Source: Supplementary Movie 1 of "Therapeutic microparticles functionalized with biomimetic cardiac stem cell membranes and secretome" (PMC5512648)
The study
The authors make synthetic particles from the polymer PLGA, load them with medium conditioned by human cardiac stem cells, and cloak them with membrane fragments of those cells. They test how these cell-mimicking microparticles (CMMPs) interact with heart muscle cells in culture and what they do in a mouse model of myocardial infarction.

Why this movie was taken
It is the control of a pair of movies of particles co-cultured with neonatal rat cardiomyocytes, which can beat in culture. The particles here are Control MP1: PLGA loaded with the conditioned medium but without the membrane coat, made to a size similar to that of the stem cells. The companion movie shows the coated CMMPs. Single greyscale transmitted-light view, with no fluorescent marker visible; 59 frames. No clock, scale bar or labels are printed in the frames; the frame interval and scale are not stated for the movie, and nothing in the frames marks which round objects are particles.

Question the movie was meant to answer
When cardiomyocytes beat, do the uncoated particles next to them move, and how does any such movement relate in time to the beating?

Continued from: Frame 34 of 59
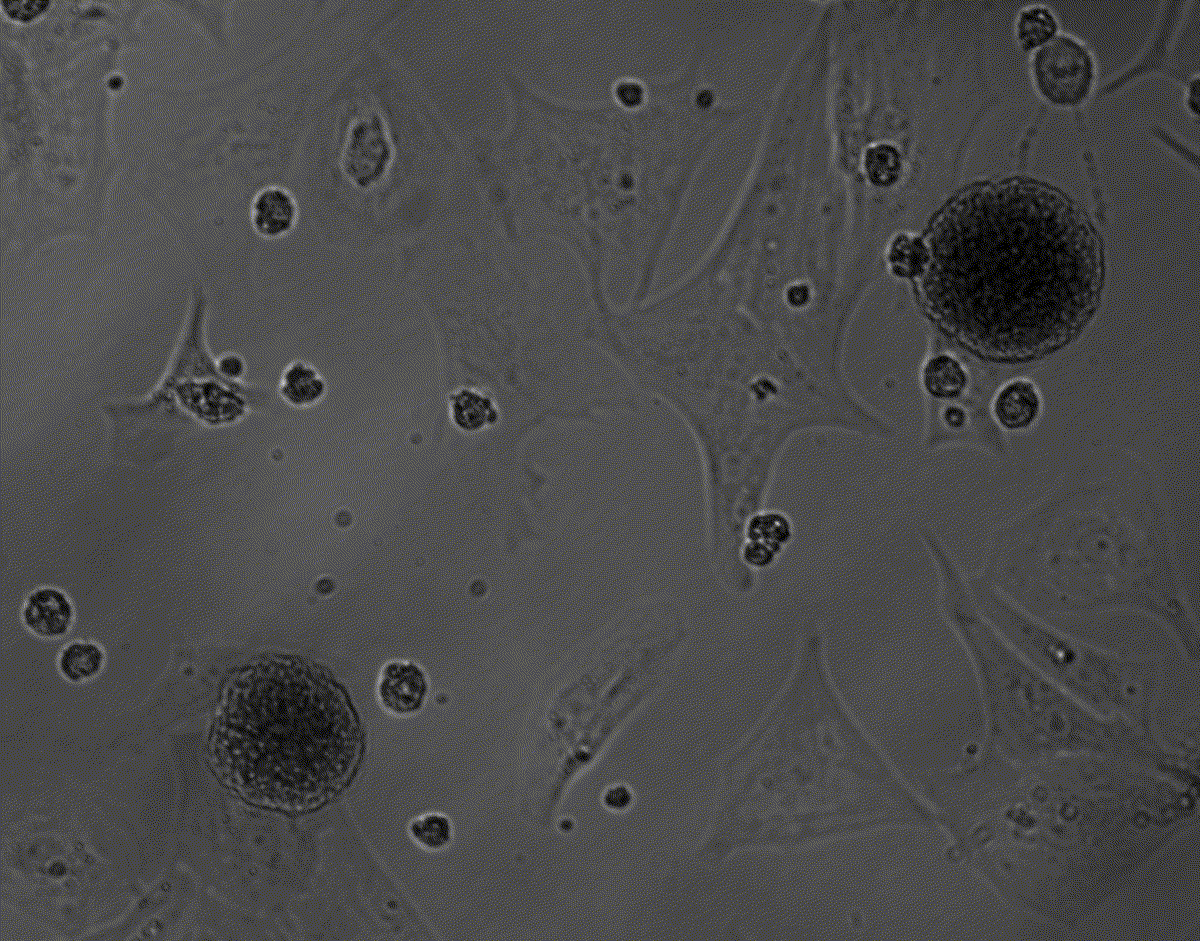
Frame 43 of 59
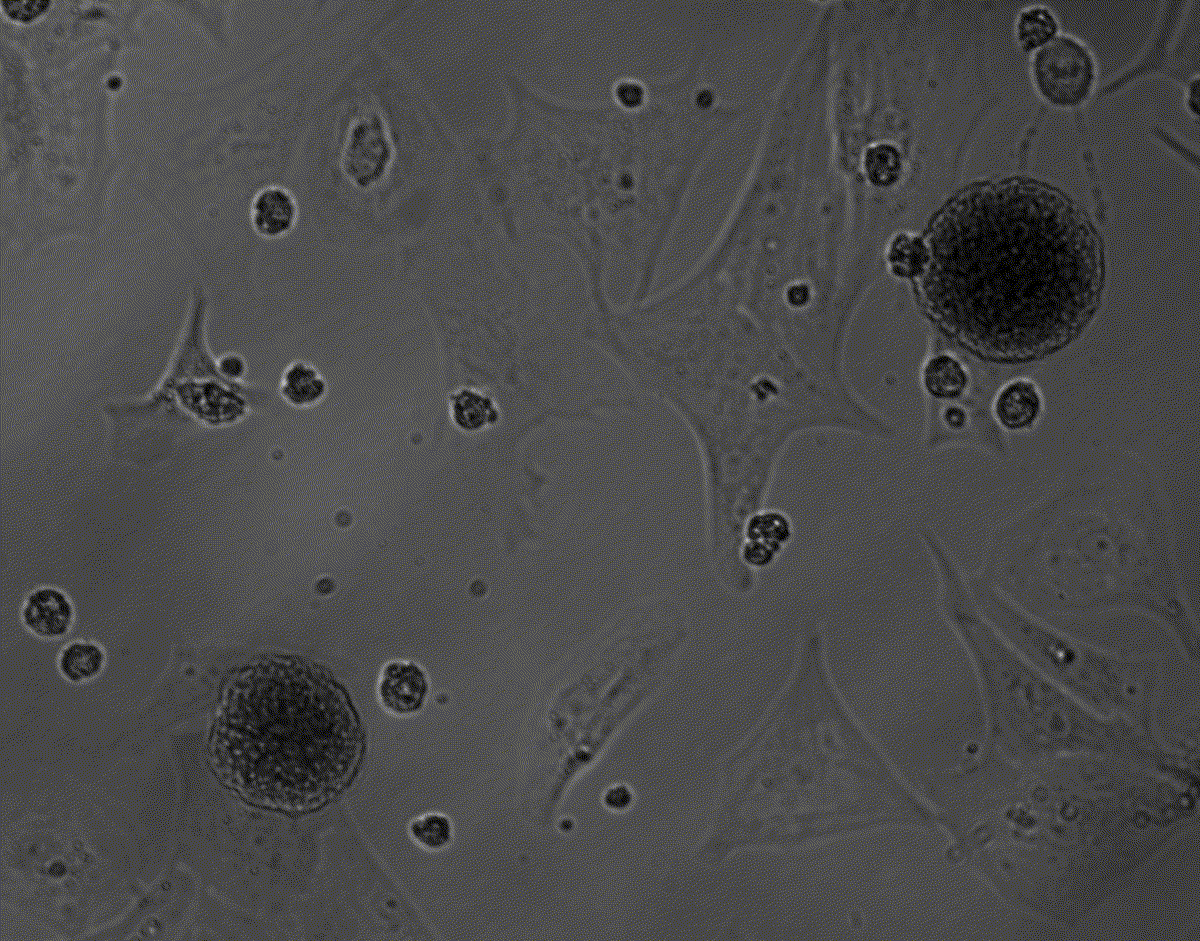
The cells beat at frames 39 and 43 and relax fully in between, so this interval again ends in contraction. The rounded body on the elongated cell and the inclusion in the broad cell move in the same frames and return to the same resting places. Complete recovery is what anchored adhesions and an elastic cytoskeleton give as calcium falls and myosin releases. Non-contractile fibroblasts would not show it unless pulled by a neighbour.

Cells of another kind are also present. The triangular cell, the spindle-shaped cell and the overlapping cells on the far side of the dish from the beating group do not deform with the beat. They are probably fibroblasts or quiescent cardiomyocytes.

This matters for the two likely Control MP1 spheres. The lower one lies among cells that do not visibly beat, so its stillness tests nothing. The upper one lies against beating cells and an object on its rim is tugged, yet it shows neither rhythmic nor cumulative displacement beyond flicker.

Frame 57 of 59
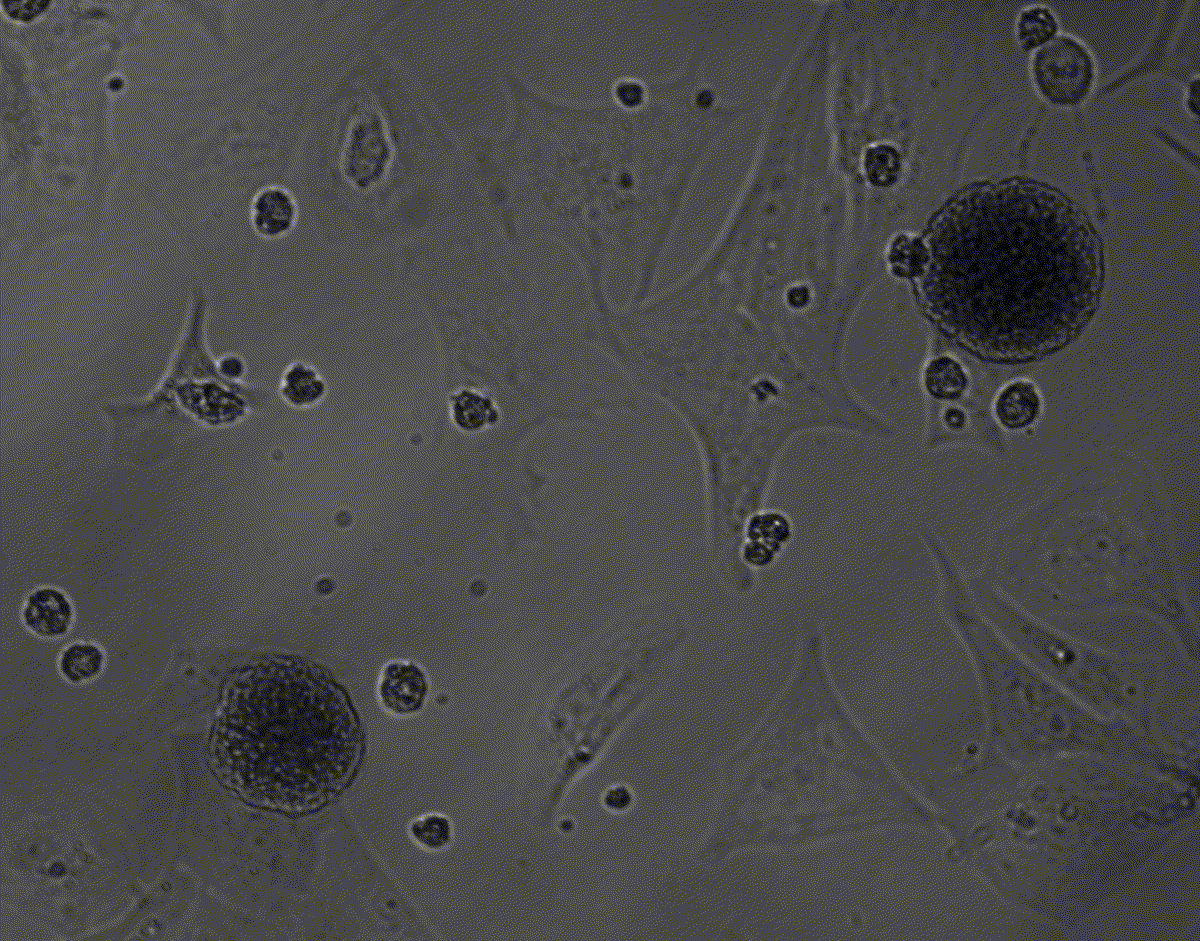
The cells go on beating but less evenly. After the contraction at frame 43 parts of the broad cell and the small cell under the upper sphere remain shortened at 44. A further, weaker contraction follows at 45, when cells far from the sphere also deform. Clear beats come at 48, 52 and 57. An early weak beat is what an action potential would give if it arrived before calcium stores had refilled, but coarse sampling of a normal beat could look similar.

At frame 52 the contraction lasts into 53 in the broad cell, while the rounded body on the elongated cell is largely back. The broad cell thus relaxes later than its neighbour.

The upper sphere remains in place throughout, with no displacement tied to any of these beats, even though the body against its rim is tugged again. A likely uncoated particle beside beating cells therefore behaves as something resting in place, held by weight or nonspecific sticking. That is consistent with poor grip without the membrane coat, but a coated particle in the same position would be needed to show it.

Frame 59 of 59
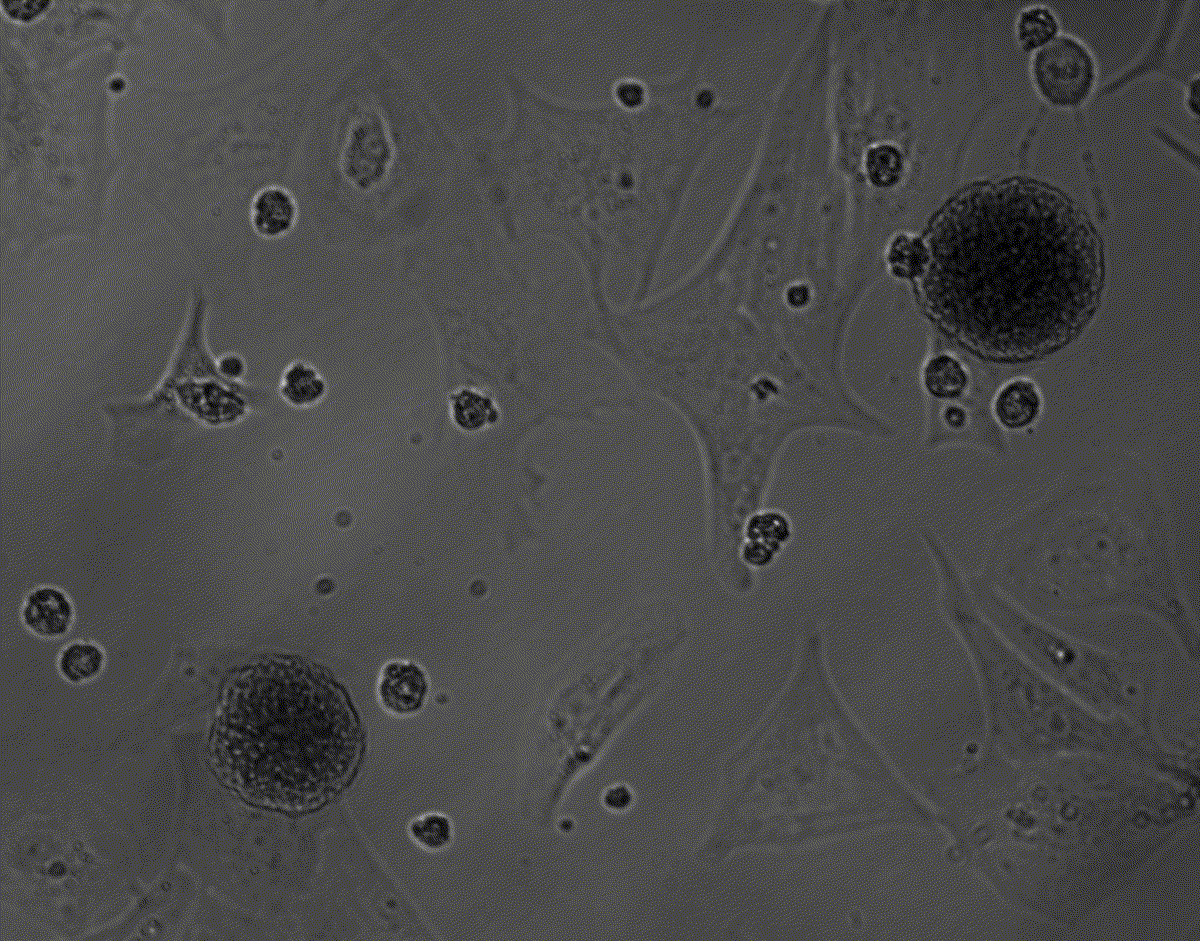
The cells relax at frame 58 and the broad cell contracts again in the last frame, only two frames after the previous beat. Its dark inclusion is once more drawn away from the narrow end by about a tenth of its width. The rounded body on the elongated cell first returns toward the upper sphere as its cell relaxes, then moves only part of the way out at frame 59. The spread cells farthest from the sphere are at rest in that frame. The last frame therefore catches the cells at different phases of a beat, or a beat that involves only some of them. The movie ends before recovery.

The upper sphere is not displaced beyond flicker in either frame. The supported result is that a likely uncoated particle beside visibly contracting cells does not move with them. Poor adhesion without the membrane coat would explain this, but so would the particle's weight or its resting on the dish. Separating these needs coated and uncoated particles compared on the same cells, with adhesion or force measured.

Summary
Several cells here beat, and the upper large sphere, the likeliest Control MP1 particle near them, does not move with them. Contractions fall near frames 1, 5, 9, 13, 18, 21, 26, 30, 34, 39, 43, 48, 52 and 57, a mean interval of 4.3 frames. Extra weaker or partial contractions come at 45 and 59. Most last about one frame and recover fully.

In each beat the interior of the broad cell beside the upper sphere is drawn away from its anchored narrow end, and its concave sides bow slightly outward. The rounded body on the elongated cell swings away from the sphere by about 6% of its width. The small cell under the sphere and spread cells farther away also deform. This fits cardiomyocyte contraction: calcium rises, myosin pulls on actin between fixed adhesions, then calcium is pumped away and the cell springs back. Triangular, spindle-shaped and overlapping cells elsewhere show no beat and are probably fibroblasts or quiescent myocytes. Nothing crawls or remodels.

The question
Largely answered for one particle. Averaged over the beats, the upper sphere shows no displacement or rotation above the measuring noise, less than a tenth of the shift of the rounded body. It lies against beating cells, and the body on its rim is tugged in the same frames. It therefore has no measurable timing relation to the beat. The lower sphere also stays still, but its neighbours do not visibly beat, so it tests nothing.

In the companion movie of coated particles, the same measurement finds at least one of the four large spheres moving in the same frames as its neighbours' beats. The contrast supports the idea that the coat helps particles couple to cells. It does not prove it: cells, contact and beat strength differ between dishes, and only one uncoated sphere is informative. The spheres are unlabelled here, and a smaller round body that moves could be a rounded cell or a small particle. With an unknown frame interval, no beat rate or delay below one frame can be given.

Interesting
1. The pull stops at the sphere. The body on its rim moves along it by about a third to a half as much as the rounded body nearby, while the sphere stays put. The bare surface may slip, or the sphere may be too heavy or rest on the dish. The difference in motion is clear; its cause is not. Test with traction-force imaging and by detaching particles under flow.

2. Cells far apart contract within about one frame of each other, and at frames 25 and 29 the cells farthest from the sphere lead the broad cell by one frame. Excitation may spread through gap junctions; in other cultures fibroblast inserts up to 300 µm long have carried impulses between myocytes [PMC5877727]. Synchrony is well supported, the route is a guess. Test with fast calcium imaging and a gap-junction blocker.

3. Thin beaded strands run from near the rounded cell above toward the upper sphere. They could be retraction fibres or cell processes. The strands are clear; their meaning is uncertain. Test with actin and membrane labelling and dye-loaded PLGA, which would also settle the spheres' identity.

